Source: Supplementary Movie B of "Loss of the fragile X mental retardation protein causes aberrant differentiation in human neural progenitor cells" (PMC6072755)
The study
The authors knock out FMR1, the gene for FMRP, in a male human iPSC line (TIG114), derive neural progenitors from knockout and parental cells, and differentiate these into neurons in aggregates called neural spheroids. They compare the two genotypes and test the protein kinase inhibitor LX7101 (10 µM).

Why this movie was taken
It is one of four movies (A to D) of calcium imaging in neural spheroids, used to follow spontaneous activity. Transient rises in intracellular calcium serve as a proxy for neuronal firing. A single green fluorescence panel is shown. The green signal is presumably the calcium indicator, brighter when calcium rises; the text available does not name it. The caption and frames do not say whether this spheroid is wild-type, knockout or drug-treated, so the condition is unknown. Frame interval, duration and scale are not given.

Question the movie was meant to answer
Do cells in this spheroid show spontaneous calcium changes, and if so, in which cells, how often and with what timing relative to each other?

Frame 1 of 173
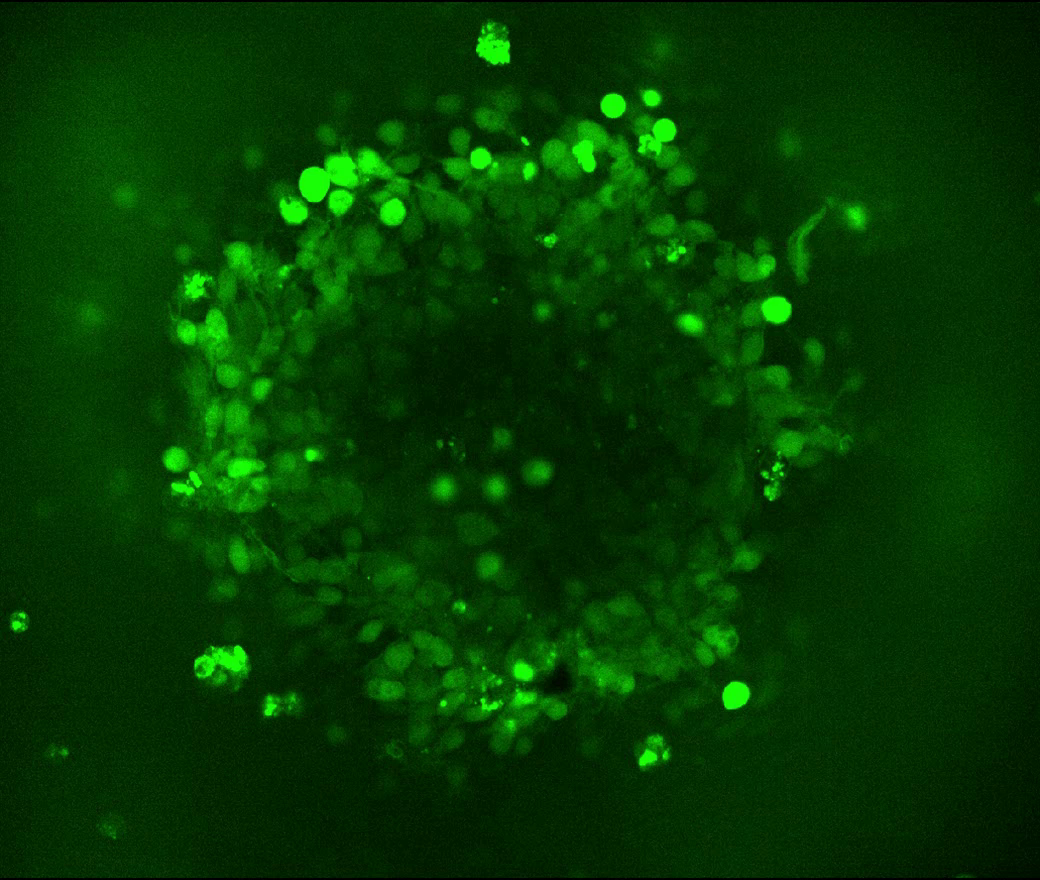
The neural spheroid is an aggregate of human neurons, probably mixed with remaining progenitors, carrying what is presumably a calcium indicator. In neurons generally, an action potential opens voltage-gated calcium channels; calcium floods the soma within milliseconds, then pumps and exchangers clear it over a second or more, so each burst appears as a brief brightening. Young neurons and progenitors can also produce slower rises from internal stores without firing. FMRP binds many mRNAs encoding synaptic proteins and ion channels and also interacts with some channels, so its loss could alter excitability, but this spheroid's genotype and treatment are unknown.

Most cells in the rim are packed oval somata with moderate, graded signal, as expected near resting calcium, and a few extend thin processes among their neighbours. The core looks dim, more likely because indicator and light reach it poorly than because its cells are silent. A handful of smooth, round, saturated cells at the edge probably hold calcium they can no longer clear, and the granular, fragmented clusters on and around the spheroid look like dying cells; neither should be counted as firing. A single frame cannot separate an active cell from a heavily loaded one, so the test is which somata brighten and then recover.

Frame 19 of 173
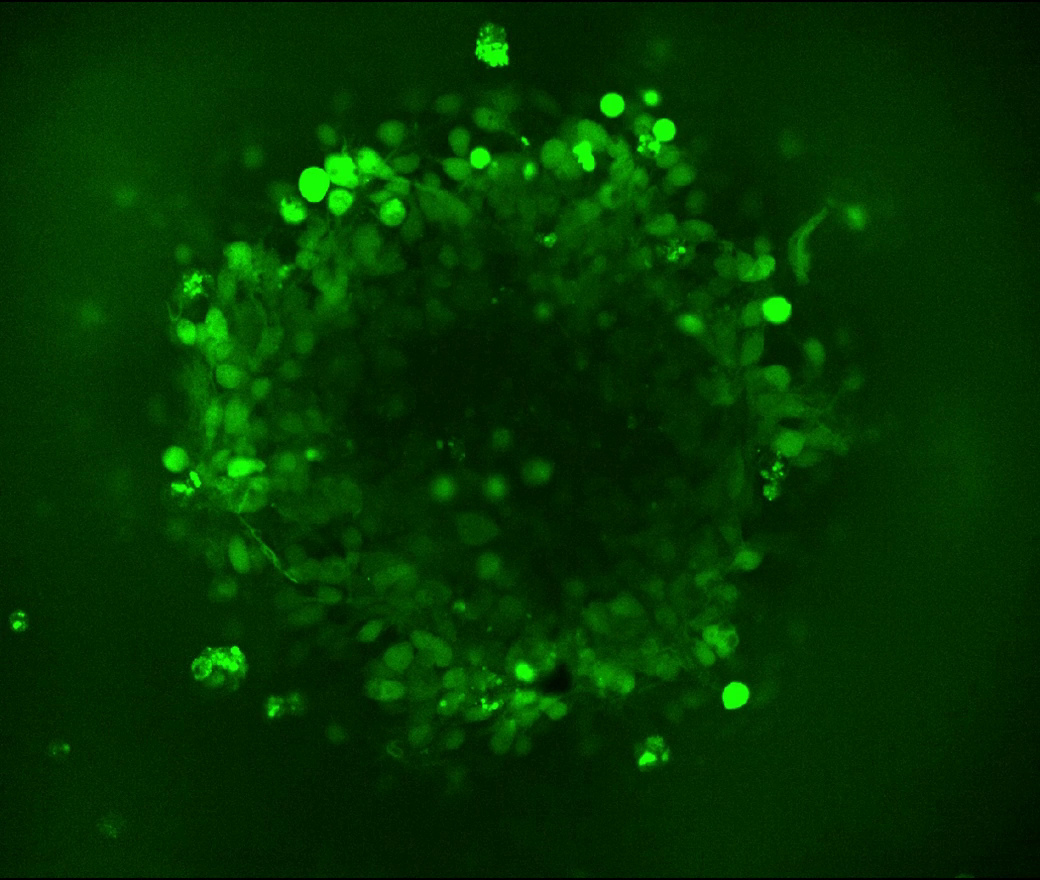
A neuron on the lower flank of the rim has fired what looks like a spontaneous calcium transient, in its soma and its neurite together. The thin neurite carried moderate signal at the start, faded until it was barely visible, then rose about 40% from frame 13 to a peak near frame 17. It can be followed across a neighbouring rounded cell to a bright soma in the cluster at its upper end, which rises about 14% at the same frames, so this is very likely the parent. The fast rise after a slow decline suggests an action potential or burst opening voltage-gated channels, with the earlier fade perhaps the tail of a previous event. A neurite has a high surface-to-volume ratio, so the same influx raises its calcium more than in a soma, and this soma is partly saturated, which hides some of its rise. Nearby cells stay sharp and do not brighten with it, which argues against a focal shift.

Fine processes around the bright cells of the upper rim also brighten by 25 to 35% between frames 10 and 14 and then fade, and a soma in the lower rim, just outside the small dark gap, rises slightly near frame 16. Most other somata only dim together, more likely indicator bleaching than falling calcium. Activity already involves several separate sites, with no sign of a whole-network burst.

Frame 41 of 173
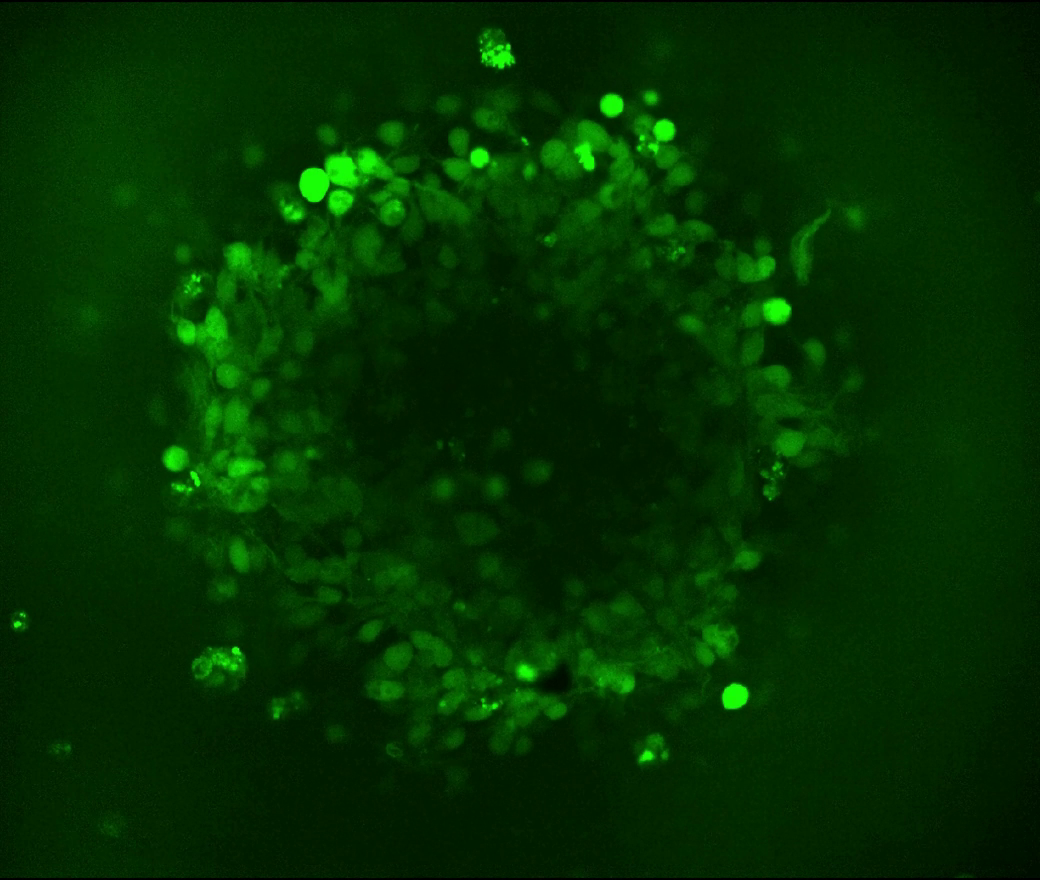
The lower-flank neuron has cleared its calcium, completing the rise and recovery expected of a real transient. Its neurite loses half of the rise by about frame 21 and has nearly merged with its surroundings by frame 26, and its soma falls back over the same frames. This probably reflects calcium pumps and exchangers restoring resting levels after a brief influx, and the matching decline in soma and neurite makes a spontaneous event in one cell more likely.

Other cells fire separately in this interval. A small soma in the outer lower rim rises about 30% by frame 29 and drops within a few frames, fine processes in the upper rim brighten near frames 33 to 34, and a small cell on the inner lower rim rises about 16% by frame 39. A bright soma just beyond the small dark gap, on the side away from the neurite, rises briefly at frame 34 and is rising again at frame 41. Fine processes on that flank brighten with it, so they probably belong to this neuron rather than marking a focal change. Most remaining cells, the blurred core cells and the haze only fade gradually, which fits bleaching. The events are local and spread over time, so this is scattered single-cell activity rather than a network burst.

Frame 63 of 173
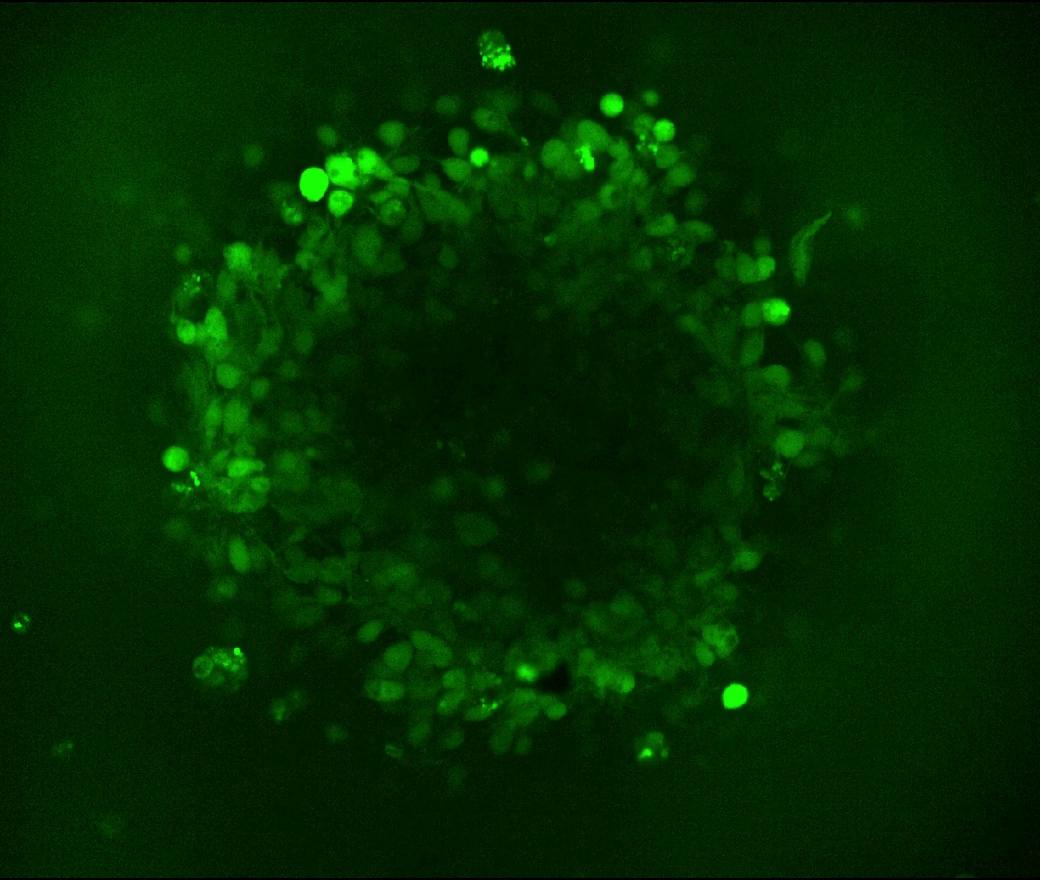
The soma beyond the small dark gap completes a clear, two-peaked calcium event, so this part of the rim is active. It peaks at frame 43, dips and peaks again at frame 49, then settles by about frame 63. Fine processes running from it in both directions, including those noted earlier on that flank, rise and fall with it. The shared course of soma and processes points to one neuron firing two bursts before its pumps have emptied it, although store release could contribute.

A second cell, a slender body lying against the lower-flank neurite, appears almost from nothing at frame 60, peaks near frame 61 at about 40% above its earlier level and is already falling at frame 63. The neurite beside it does not brighten, so these are separate cells and contact alone did not pass the signal on. Neither event recruits its neighbours.

The rim, core cells and haze otherwise fade one way, as bleaching predicts. A rounded, formerly saturated cell on the flank opposite the neurite becomes mottled by about frame 57; it may be losing indicator or deteriorating, or bleaching below saturation may be exposing existing structure. Without a rise and recovery, this should not be counted as firing.

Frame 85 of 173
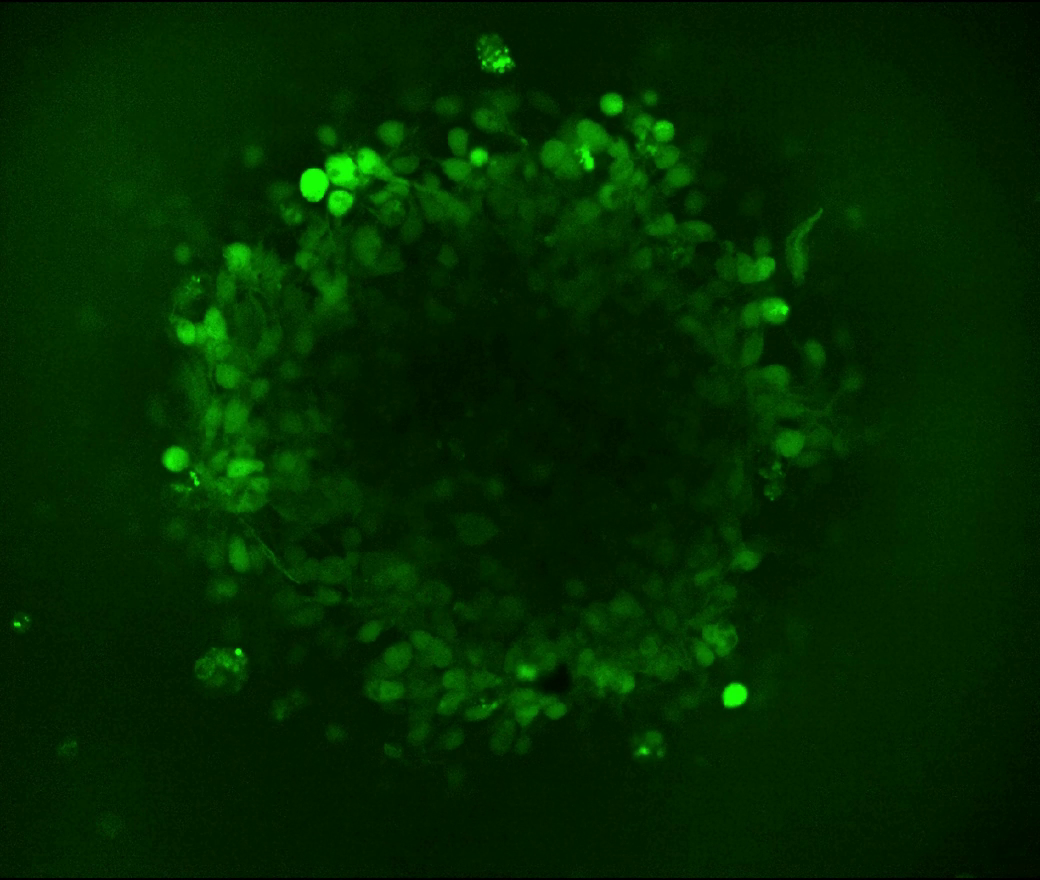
The lower-flank neuron has entered a run of repeated firing. Its neurite brightens along its length near frame 67 (about 11%), again and more strongly near frame 78 (about 20%), and is brightening once more at frames 84 to 85; its soma rises slightly with each. The events come roughly 7 to 11 frames apart, and the neurite clears most of its calcium between them, so the neuron probably fires a series of short bursts after the long silence that followed its first event.

An elongated cell in the lower half of the dim core fires clearly as well: almost invisible before, it rises nearly 60% at frame 74, stands out with a short process at its tip, and is largely gone by frame 77. This shows that core cells can be loaded and active, so the core's dimness does not mean silence. A soma higher on the neurite's flank rises about 25% by frame 71, and the lower-rim soma just outside the dark gap steps up by about 18% at frame 81 and stays partly raised.

These sites peak at different frames and their neighbours do not follow, so there is still no synchronous network burst. Other blurred core cells become fainter, probably through bleaching or slight focal drift.

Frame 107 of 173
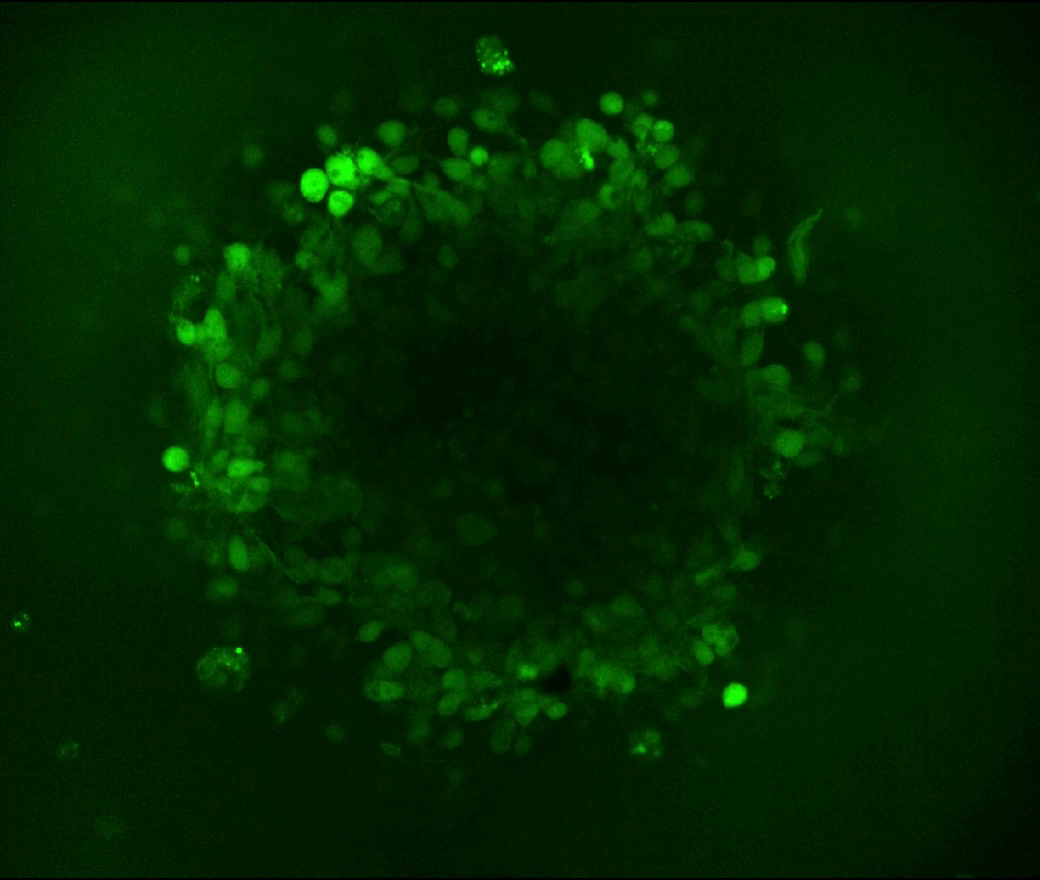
Two neighbouring-region somata of the lower rim now fire large calcium transients, one after the other. A smaller soma farther out rises about 45% to a peak at frame 89 and loses half of it by frame 94. The soma just outside the small dark gap, already partly raised since frame 81, climbs further from about frame 88 to a peak at frame 99, then falls quickly and is back near rest by frame 107. The stepped, slow climb suggests repeated firing that admits calcium faster than pumps and exchangers remove it, although store release could give a similar rise. The two events overlap but peak 10 frames apart, and the cells between them stay nearly steady, which argues against a focal shift and gives no clear sign of shared drive.

Elsewhere an elongated cell on the flank opposite the neurite rises about 20% at frame 100, and fine processes on the upper rim brighten at frame 107. The lower-flank neurite gives only small rises near frames 86, 94 and 100, so its run of firing is dying down, and it is close to its surroundings by frame 107. One strongly loaded cell on the upper rim dims without rebounding, which fits bleaching or indicator loss. Activity involves many sites but remains unsynchronised.

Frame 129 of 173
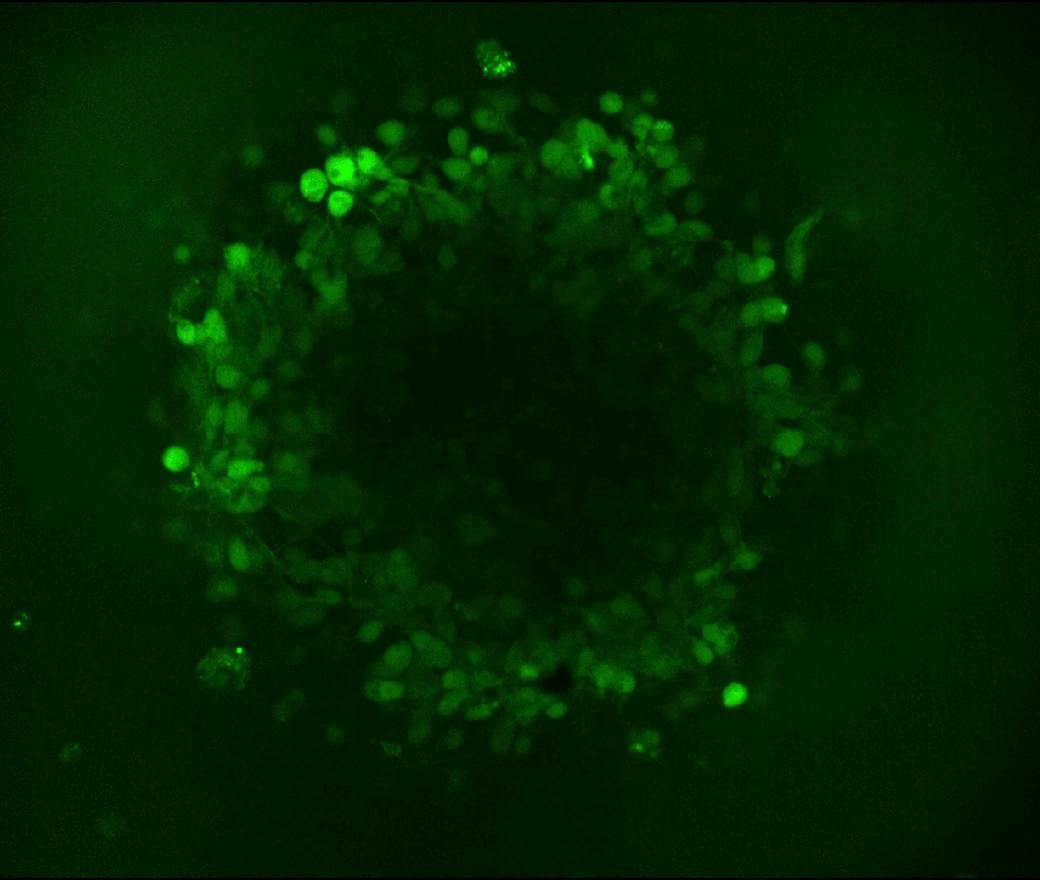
The spheroid is clearly active in this interval, with several cells firing in turn. The soma beyond the small dark gap gives its strongest transient yet, rising about 35% to a peak at frame 117 and losing half by frame 121, while its processes light up on both sides. On the opposite, upper rim an oval soma and a smaller structure touching it rise together at the same frame, by roughly 17%. The contact makes a shared cell or local coupling possible there; the match with the distant soma could simply be chance.

A small soma on the inner lower rim, on the neurite's side, barely visible before, brightens by about 70% at frame 126 and has lost half of that by frame 129. Another small inner-rim cell peaks near frame 124, the elongated cell on the flank opposite the neurite fires a second time at frame 126, and the core cell gives a smaller repeat near frame 109. Several cells are therefore repeat firers with long, unequal gaps. The lower-flank neurite and the soma just outside the gap stay near rest.

The strongly loaded round cells on the upper rim show uneven interiors as they drop below saturation, probably because bleaching exposes the nucleus or indicator held in compartments, though deterioration is possible.

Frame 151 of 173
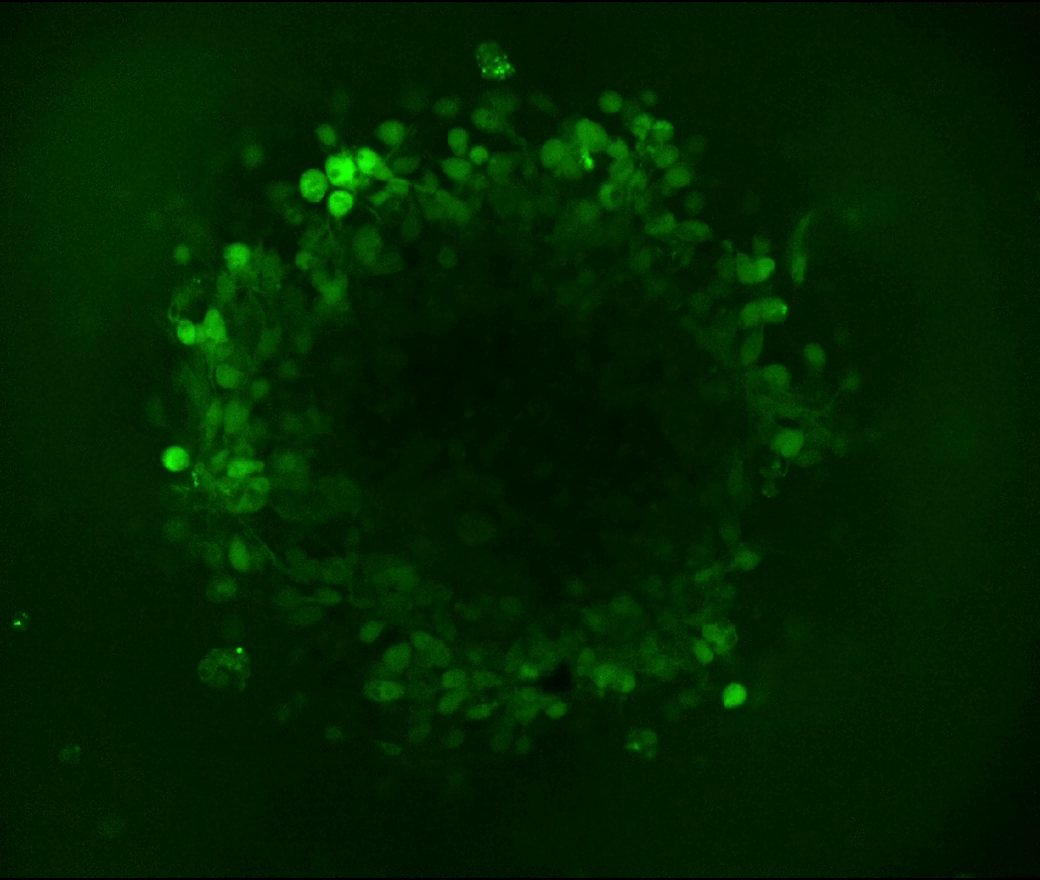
The spheroid has its quietest spell so far: the inner-rim soma that fired at frame 126 finishes its recovery, and no further soma makes a clear rise and recovery. The one distinct event is at the upper rim, where fine processes around a bright cell brighten by about 20% near frame 139 and have lost half of that by frame 143; they brightened in the same way at frames 10 and 107. That confines the visible calcium rise to thin processes, perhaps because the cell body they surround is too bright to show a change. The lower-flank neurite stays a faint line, so the run of closely spaced events that ended near frame 100 has not resumed. Such a burst followed by long silence fits irregular firing rather than a steady pacemaker, although bleaching makes small events harder to detect.

A spindle-shaped cell lying just outside the rim, on the flank away from the neurite, loses signal from its outer half and its tip swings more upright, while the end nearer the spheroid stays visible. Because its outline changes along with its signal, it is probably shifting, shrinking or leaving the focal plane rather than clearing calcium after firing. The strongly loaded upper-rim cells keep their uneven interiors, while deeper cells fade further, again consistent with bleaching.

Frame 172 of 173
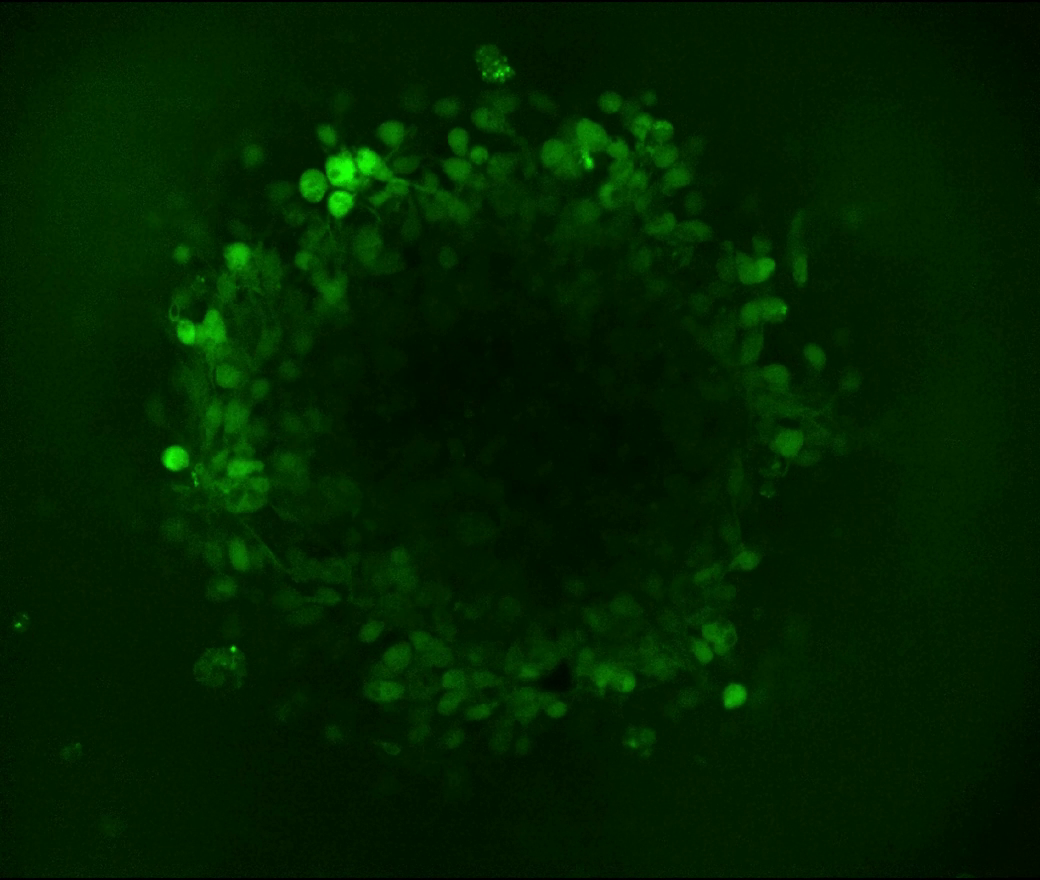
The spheroid ends the recording in an active spell, with several somata completing a rise and recovery. The soma beyond the dark gap fires at frame 156 (about 28%) and again at frame 166 (about 21%), each time with its processes. The small soma on the inner lower rim, on the neurite's side, fires at frame 159 (about 50%), recovers, and rises again by frame 171, too late for its recovery to be recorded. The smaller outer soma of the lower rim gives a weaker second event at frame 159. Near frame 167 a soma on the flank opposite the neurite brightens together with a thin process running up from it, and a small outer lower-rim soma also repeats. The joint rise of soma and process again points to firing of whole neurons rather than local change.

The lower-flank neurite makes no new event. The spindle-shaped outer cell keeps losing its outer half without recovery, which still argues against a transient, and deeper cells keep fading as bleaching predicts.

Overall, about twenty sites produce transients during the recording, several of them repeatedly, and their timings coincide no more than chance would predict. This spheroid therefore has frequent single-cell activity without visible network synchrony. With the condition unknown, it says nothing about FMRP or LX7101.

